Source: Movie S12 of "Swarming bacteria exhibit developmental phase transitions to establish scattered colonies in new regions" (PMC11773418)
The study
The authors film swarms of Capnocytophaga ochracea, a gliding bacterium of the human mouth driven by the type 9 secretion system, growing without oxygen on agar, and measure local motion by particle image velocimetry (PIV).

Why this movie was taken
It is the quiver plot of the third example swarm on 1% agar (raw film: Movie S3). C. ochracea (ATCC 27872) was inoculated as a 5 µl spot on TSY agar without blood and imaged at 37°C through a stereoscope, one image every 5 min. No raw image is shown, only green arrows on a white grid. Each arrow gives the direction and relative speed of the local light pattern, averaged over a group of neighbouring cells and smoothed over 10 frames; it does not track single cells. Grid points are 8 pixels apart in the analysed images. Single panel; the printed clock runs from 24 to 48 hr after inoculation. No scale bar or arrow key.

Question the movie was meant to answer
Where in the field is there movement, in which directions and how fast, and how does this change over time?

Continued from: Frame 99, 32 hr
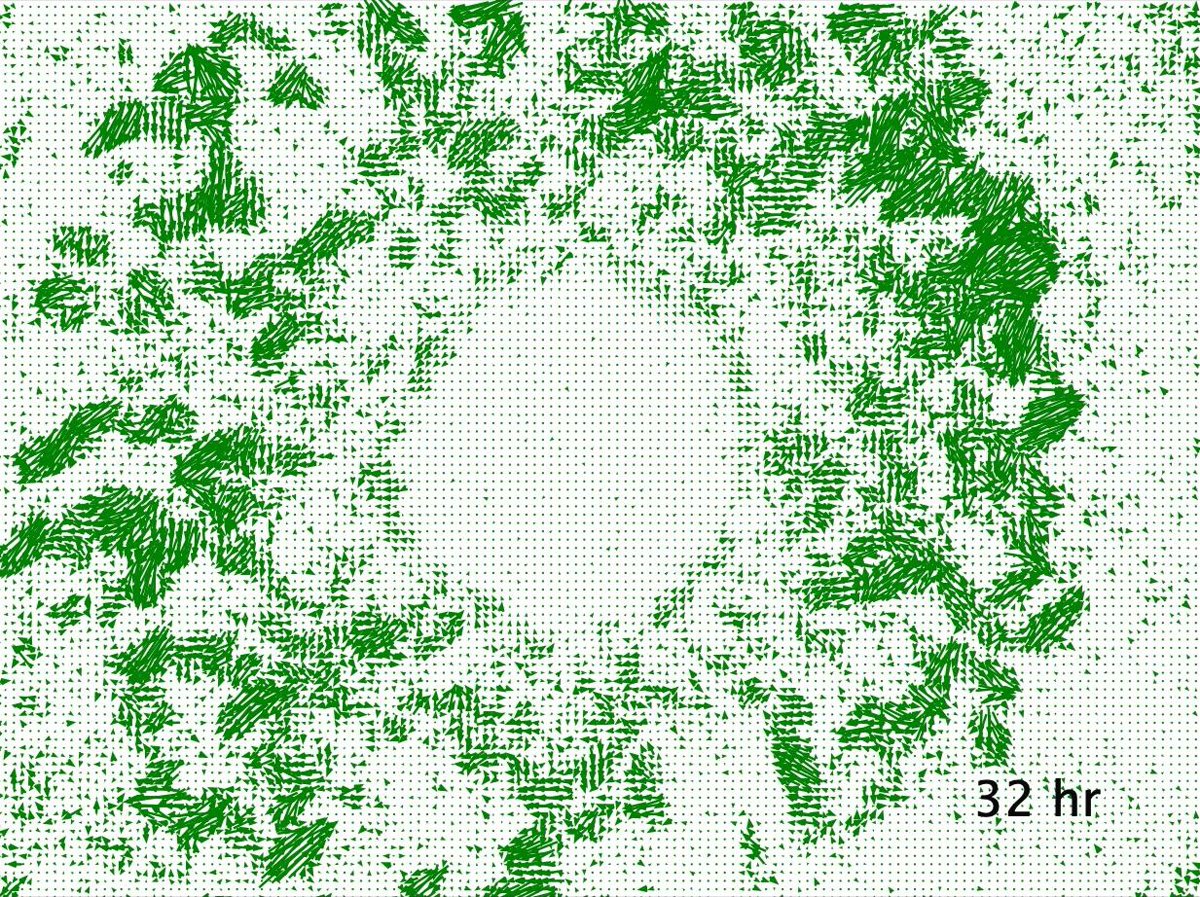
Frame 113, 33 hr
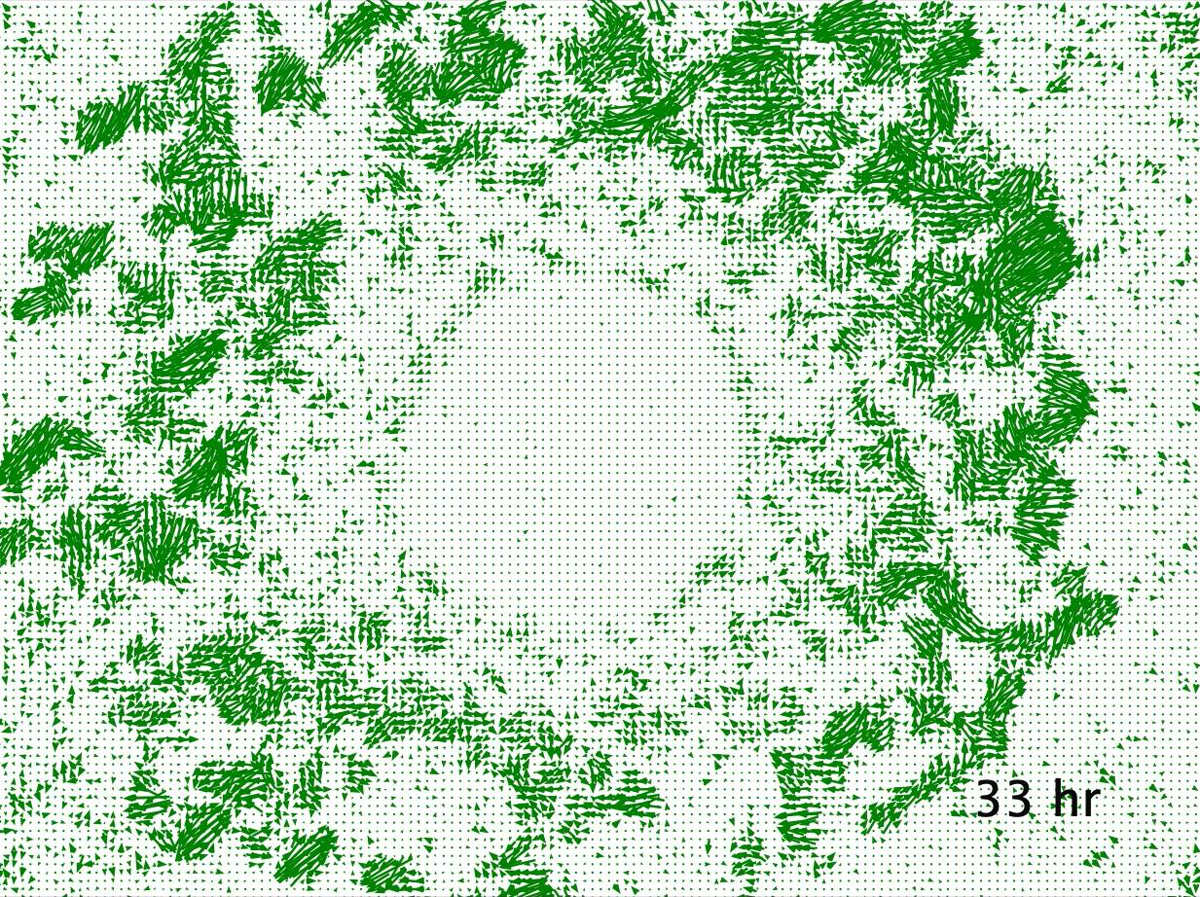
The swarm's coordinated motion is becoming an outward-moving belt, with cells going quiet behind it as the front advances. The inner ring is now only scattered arrows, and neighbouring patches on the left and upper left fade while outer groups persist. Behind the belt the raw film shows bright clumps building up, so texture is not lost: cells there have probably packed into mounds or run short of nutrients.

At the lower right, a curled group opens and joins inner patches into one sinuous band ending in a lobe tip that gains about three grid spacings. Along the outer limb the drawn arrows seem to follow the band, but this is the inverted vertical component: in the raw film the limb is a long, thin bundle that sweeps broadside, outward and downward, as its tip extends. Cells are therefore pushing this edge sideways; streaming along it is possible but not shown.

The upper-right band breaks up again, but its densest patch, nearly stalled before, advances about two spacings. On the left, a branched group separates into pieces, while two groups below merge into a compact patch with curving arrows, possibly turning cells, though not a demonstrated vortex.

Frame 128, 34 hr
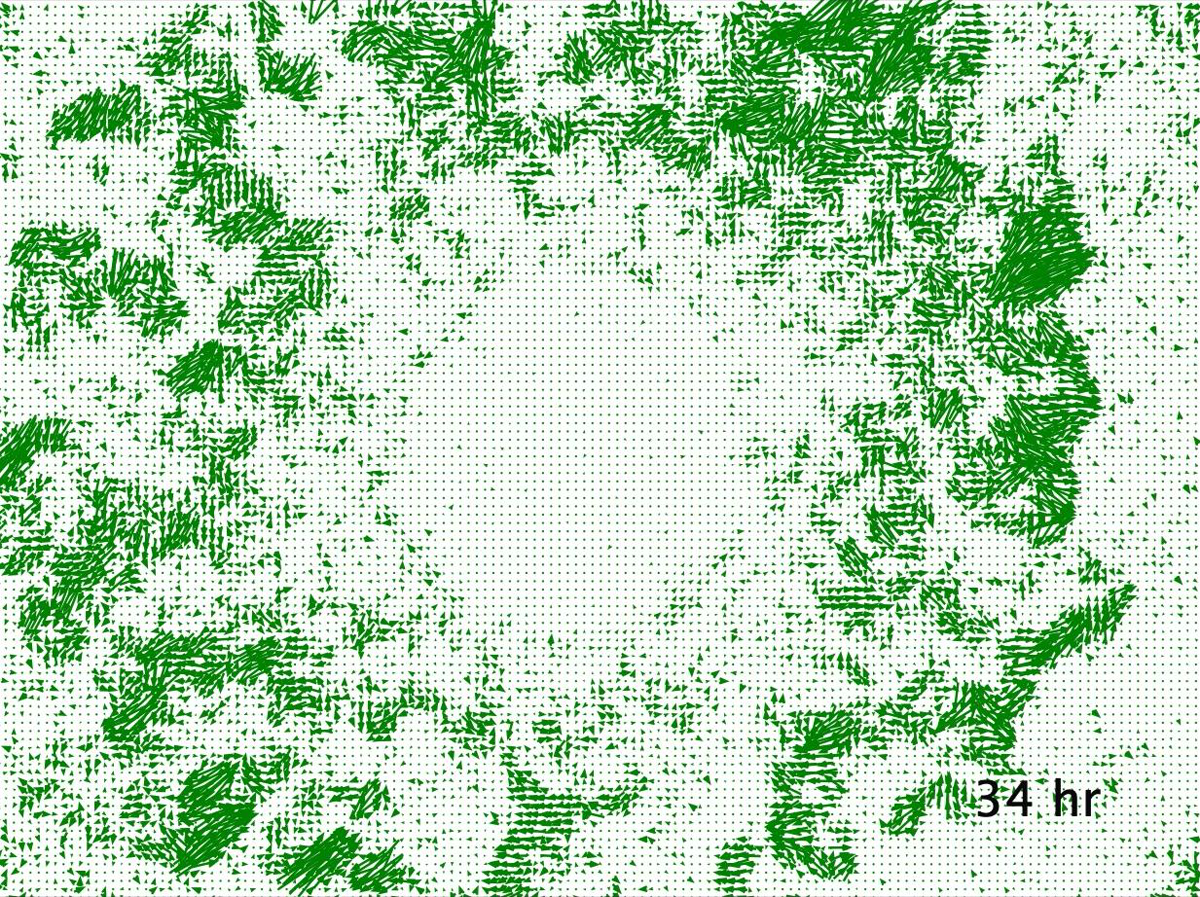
The swarm sustains its outer advance while its alignment keeps rearranging within the hour, so coordinated motion here seems short-lived and local. At the lower right, the inner bends of the sinuous band lose coordination early, yet the outer bundle keeps sweeping broadside and its tip gains about two grid spacings. Cells already in the lobe probably drive it, by gliding, growth or both.

On the lower left, the compact patch with curving arrows opens within about 40 minutes into an arch with an outward limb, which argues against a lasting vortex. Just above it, a strong group loses density while a curved band forms on its outer side, which in the raw film moves outward.

On the right flank, two patches fuse into one scalloped front that advances barely one spacing, probably as neighbouring lobes broaden and meet. The inner ring is almost gone and the quiet zone widens, extending the shutdown behind the belt.

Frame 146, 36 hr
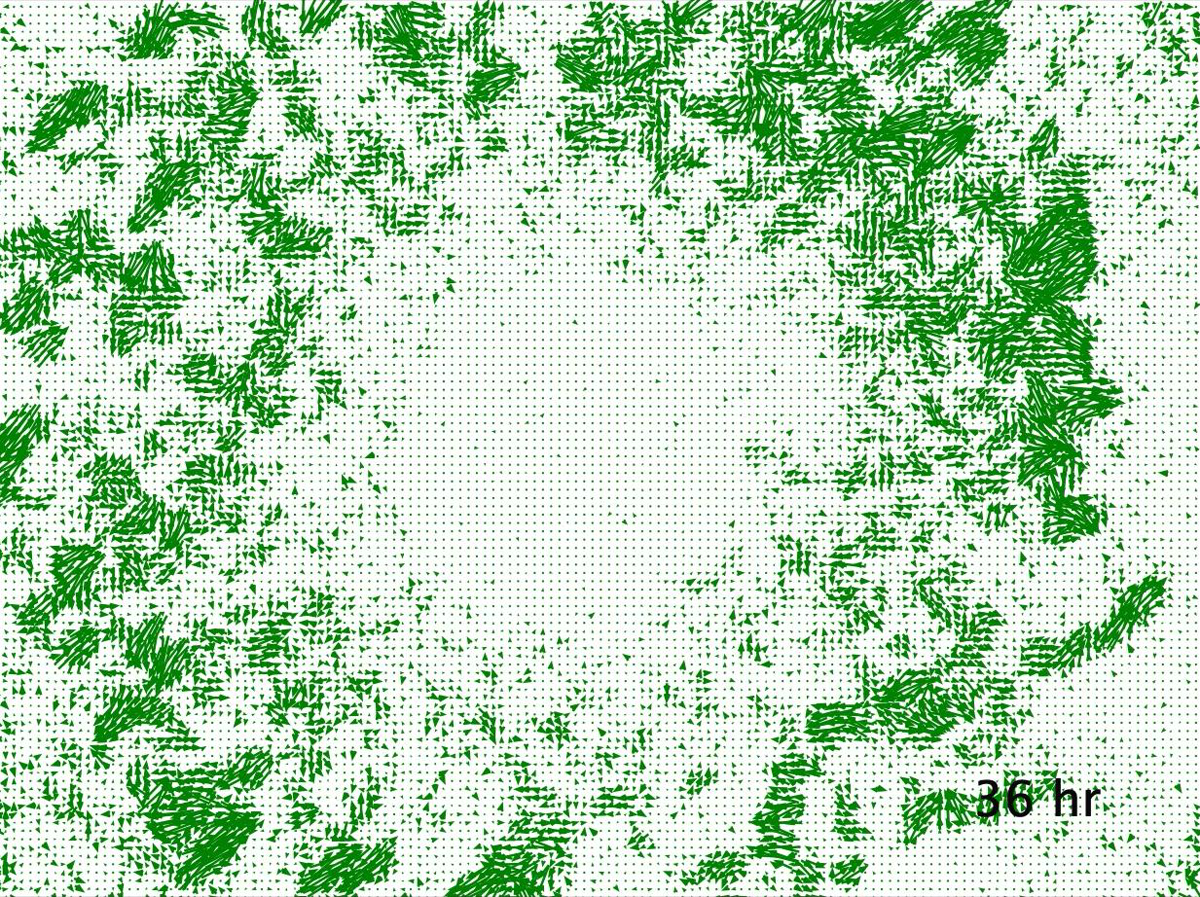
The swarm keeps advancing, but its lobes increasingly move as separate units, now with little visible motion linking them. At the lower right, the wedge joining the outer limb to the inner chain falls quiet, yet the detached tip gains about three grid spacings and curves. This strengthens the view that cells already near the front sustain the advance, by gliding, growth or both. The right-flank front reopens into bulges, so the fusion I noted did not last; parts of it advance by two or three spacings while the dense patch above barely moves and its arrows become curved.

On the upper left, a new diagonal band forms on the outer side of a bent one whose inner limb weakens. Its arrows are drawn along it, but the raw film shows such bundles sweeping outward across their length, so motion has shifted to a new outer edge rather than been steered along a stream. Farther down, a strong group disperses slightly inward, so not all activity travels outward. The bottom stream withdraws toward the field's edge as its inner network fades, probably another part of the shutdown behind the belt.

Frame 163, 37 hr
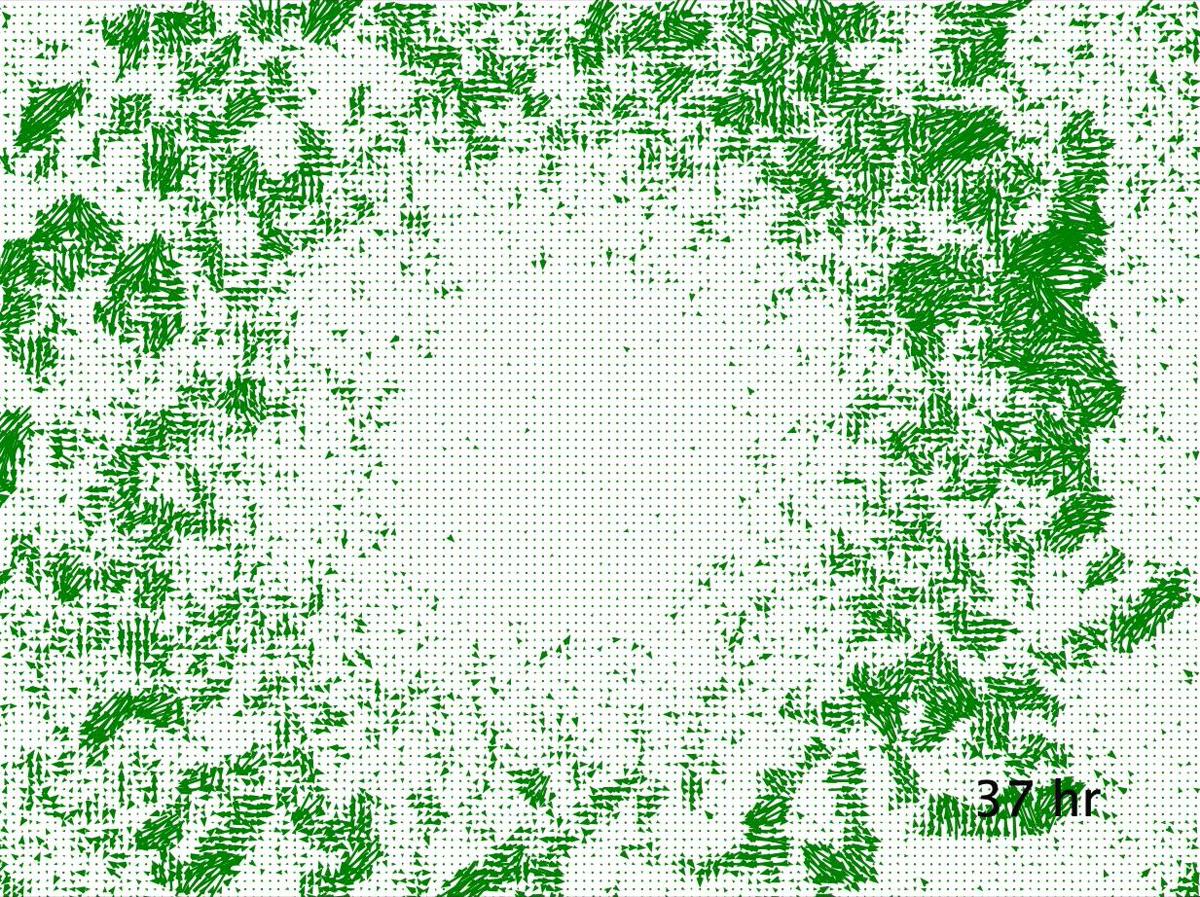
The swarm is becoming lopsided, as coordinated motion consolidates on the right flank and breaks down over much of the left. On the right, separate bulges join into one thick, nearly continuous front and a new limb extends it upward, so my view that lobes were increasingly isolated does not hold here. This front deepens inward while its outline advances only slightly, probably as neighbouring cell groups merge faster than the edge can spread. The lower-right tip still gains about two spacings although its inner link fades, and a patch below it lengthens outward.

On the left, strong groups fade or split and the quiet centre broadens, but an outer pair builds into arches. Loops also form around quiet pockets at the upper left and lower right, the latter opening again within about half an hour. Arrows in several loop limbs cross the limb, and in the raw film the left-hand loops are thin curved bundles expanding outward around a dim interior, which fits spreading lobe margins better than circulating cells. The still cores may hold a thin, even layer whose movement PIV cannot follow, or cells that have stopped.

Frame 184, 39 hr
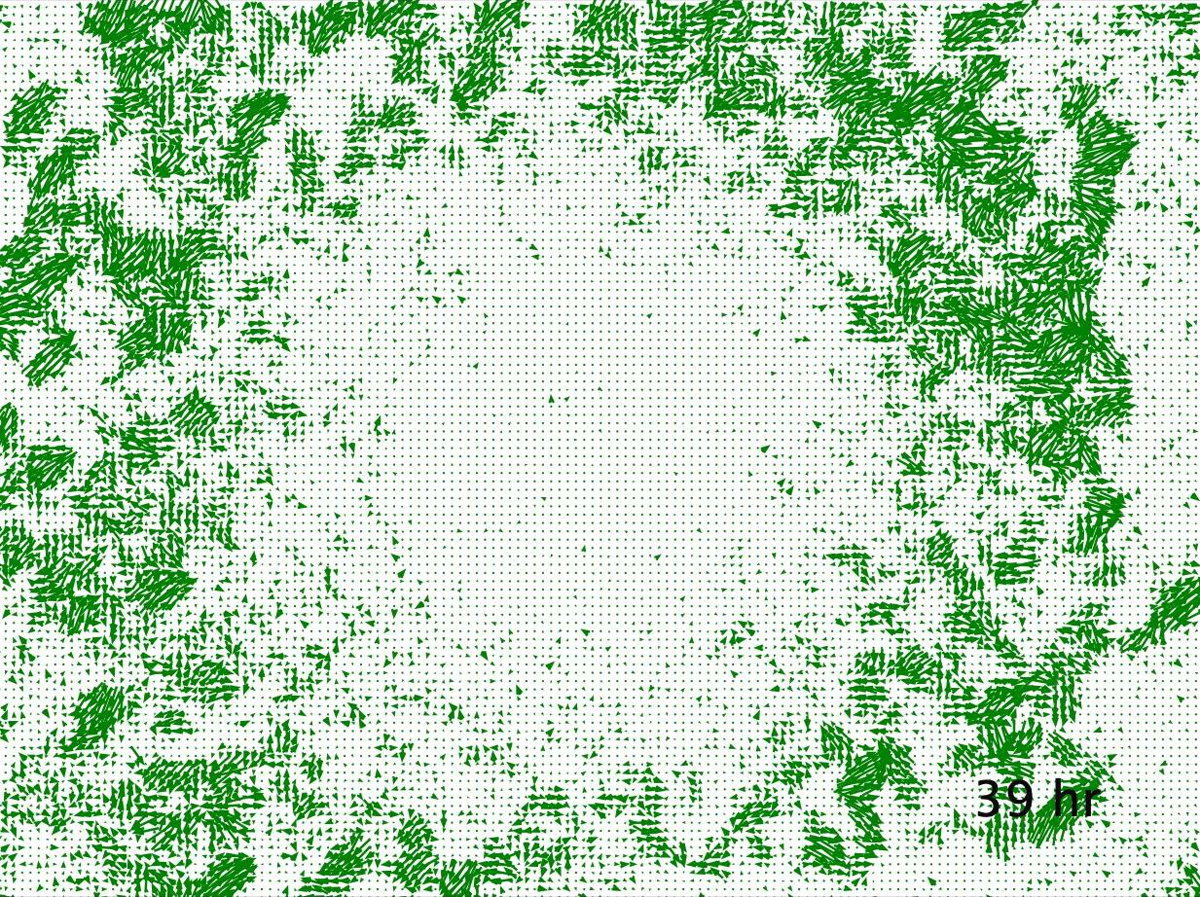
The swarm regains coordinated motion on its left flank while the quiet centre keeps widening, so the lopsidedness I described was partly temporary. There, the outer arch gives way to parallel diagonal bands near the field's edge. They look like streams, but the raw film shows curved bundles sweeping across their own length, so these are probably successive lobe margins. Just inside, a compact group enlarges into a thick mass with several arrow directions, as if neighbouring cell groups had merged without sharing one heading. The upper-left loop breaks within about an hour, so its quiet pocket was short-lived too.

On the right flank, the upper-right band grows toward the front, whose upper limb advances about three grid spacings while the middle gains barely one and the lower part thins. Within the front, arrows fan around a focus that persists through the later part of the interval. The inverted vertical component prevents reading this as spreading or converging; the raw film shows many short bundles and clumps there shifting in different directions. The lower-right tip reaches the field's edge, and its inner link re-forms, so loss of visible connection to cells behind it was reversible.

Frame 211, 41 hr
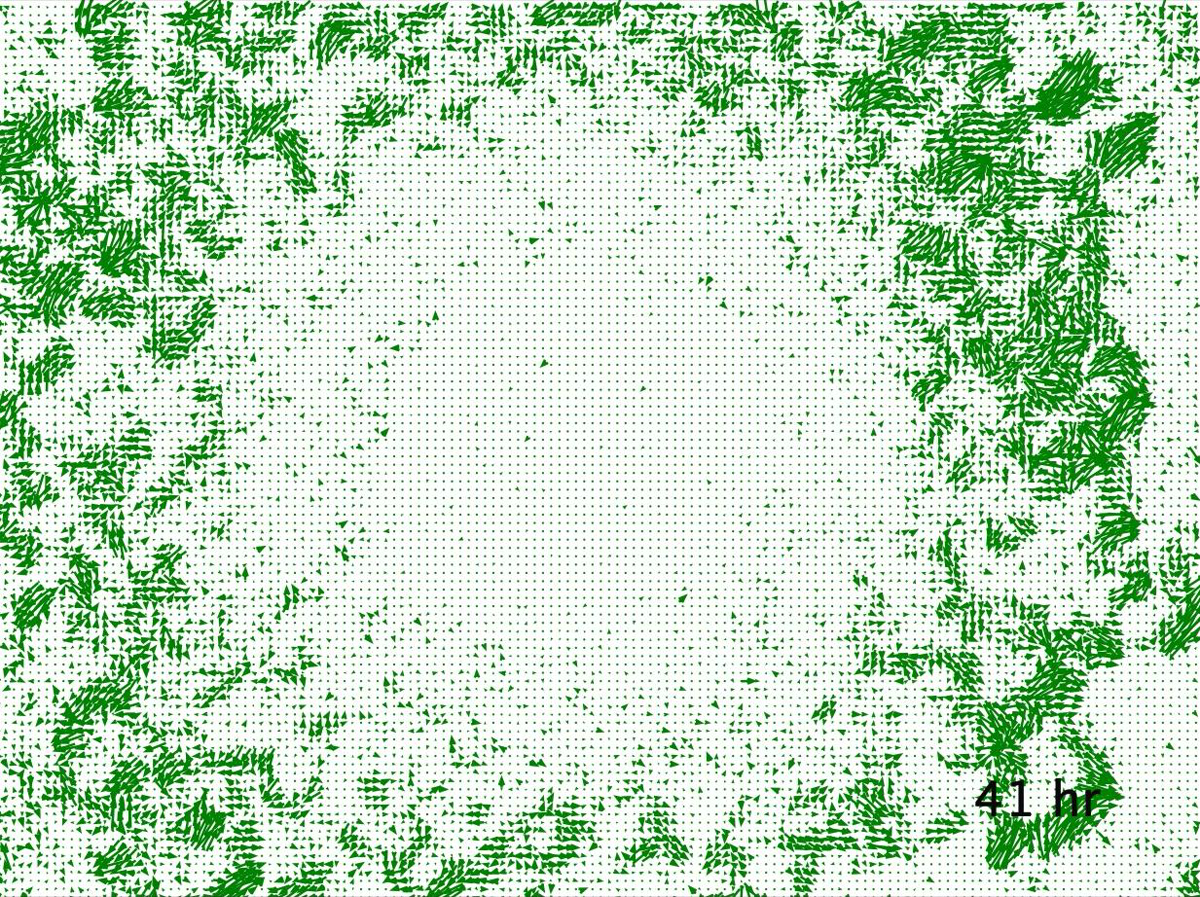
The swarm now keeps its strongest coordinated motion on the right flank, while cells farther in continue to go quiet. The quiet zone's right border moves outward by several grid spacings, as the front gains about two or three, so the active belt narrows in places. Behind it the raw film keeps many bright clumps that hardly shift, so texture is present and cells there have probably settled, through crowding or nutrient shortage.

At the lower right, an outer limb strengthens and joins the patch below it, enclosing a still pocket for over an hour, longer than earlier loops. Its arrows fan across the limb, which fits a bulging lobe margin better than circulating cells. The neighbouring tip at the field's edge broadens as its arrows steepen, as if the lobe were spreading sideways.

The upper front patch divides into two diagonal groups, and the fan around a focus is no longer clear. On the left, diagonal bands merge into a larger one around 40 hr, then fragment, so the regained coordination was again brief.

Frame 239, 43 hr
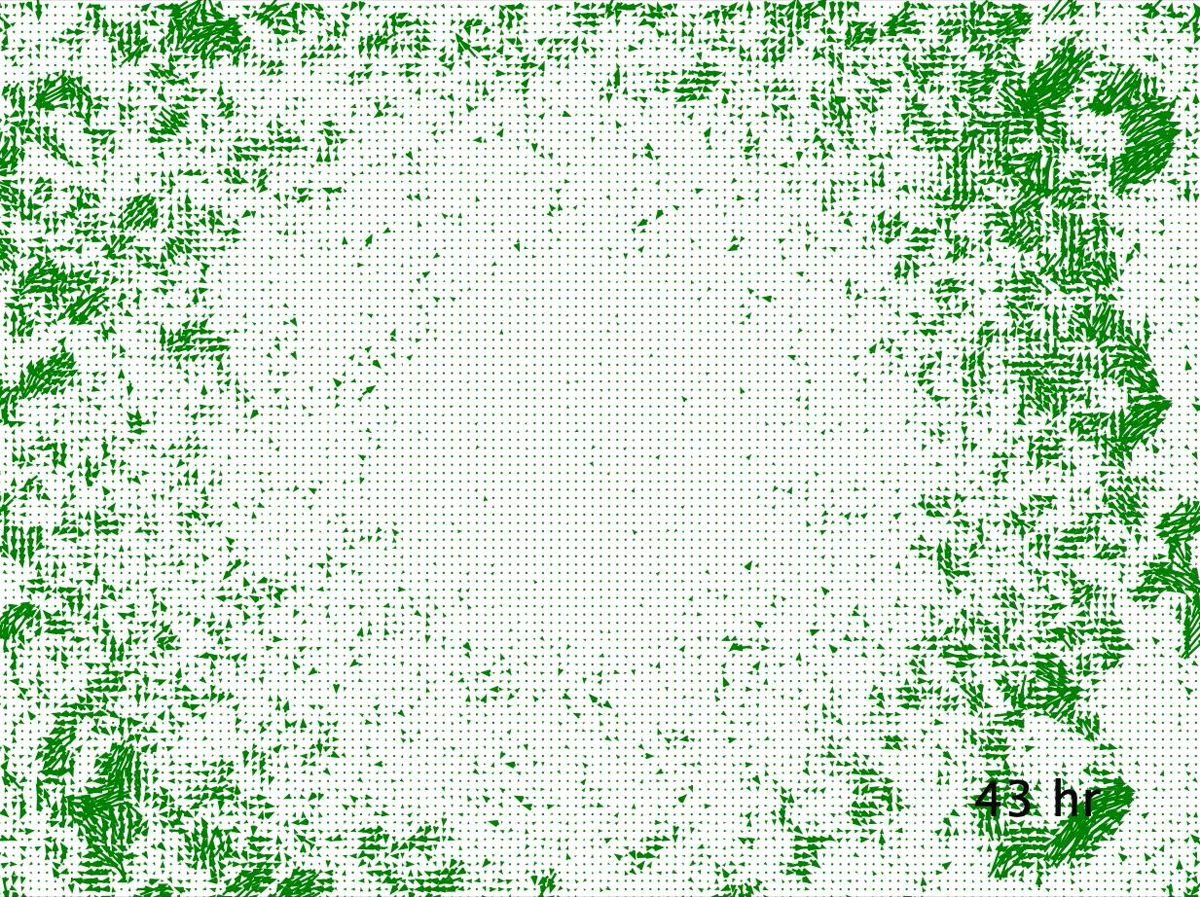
The swarm's strongest coordinated motion is shrinking to the outer margins of a few right-flank lobes, as cells behind them lose shared motion. The thick mid-right front is dense through about 42 hr, then loosens into short arrows with mixed directions, yet its tip still gains about two grid spacings. Continued advance therefore does not need a deep aligned belt behind it; gliding near the margin, with growth, is probably enough.

At the upper right, a compact diagonal group broadens and curls into a thick crescent around a quiet pocket, advancing about two spacings. In the raw film it is a curved bundle moving outward across its own length, again favouring a bulging margin over circulating cells. The lower-right loop opens as its upper outer limb fades, while its lower limb advances similarly.

On the left, groups briefly consolidate, then thin, although cells at the lower left form a dense patch with mixed headings. Activity along the bottom also wanes, consistent with the spreading shutdown. Clumps in the quiet zone stay well textured in the raw film, so crowding or nutrient shortage explains it better than lost texture.

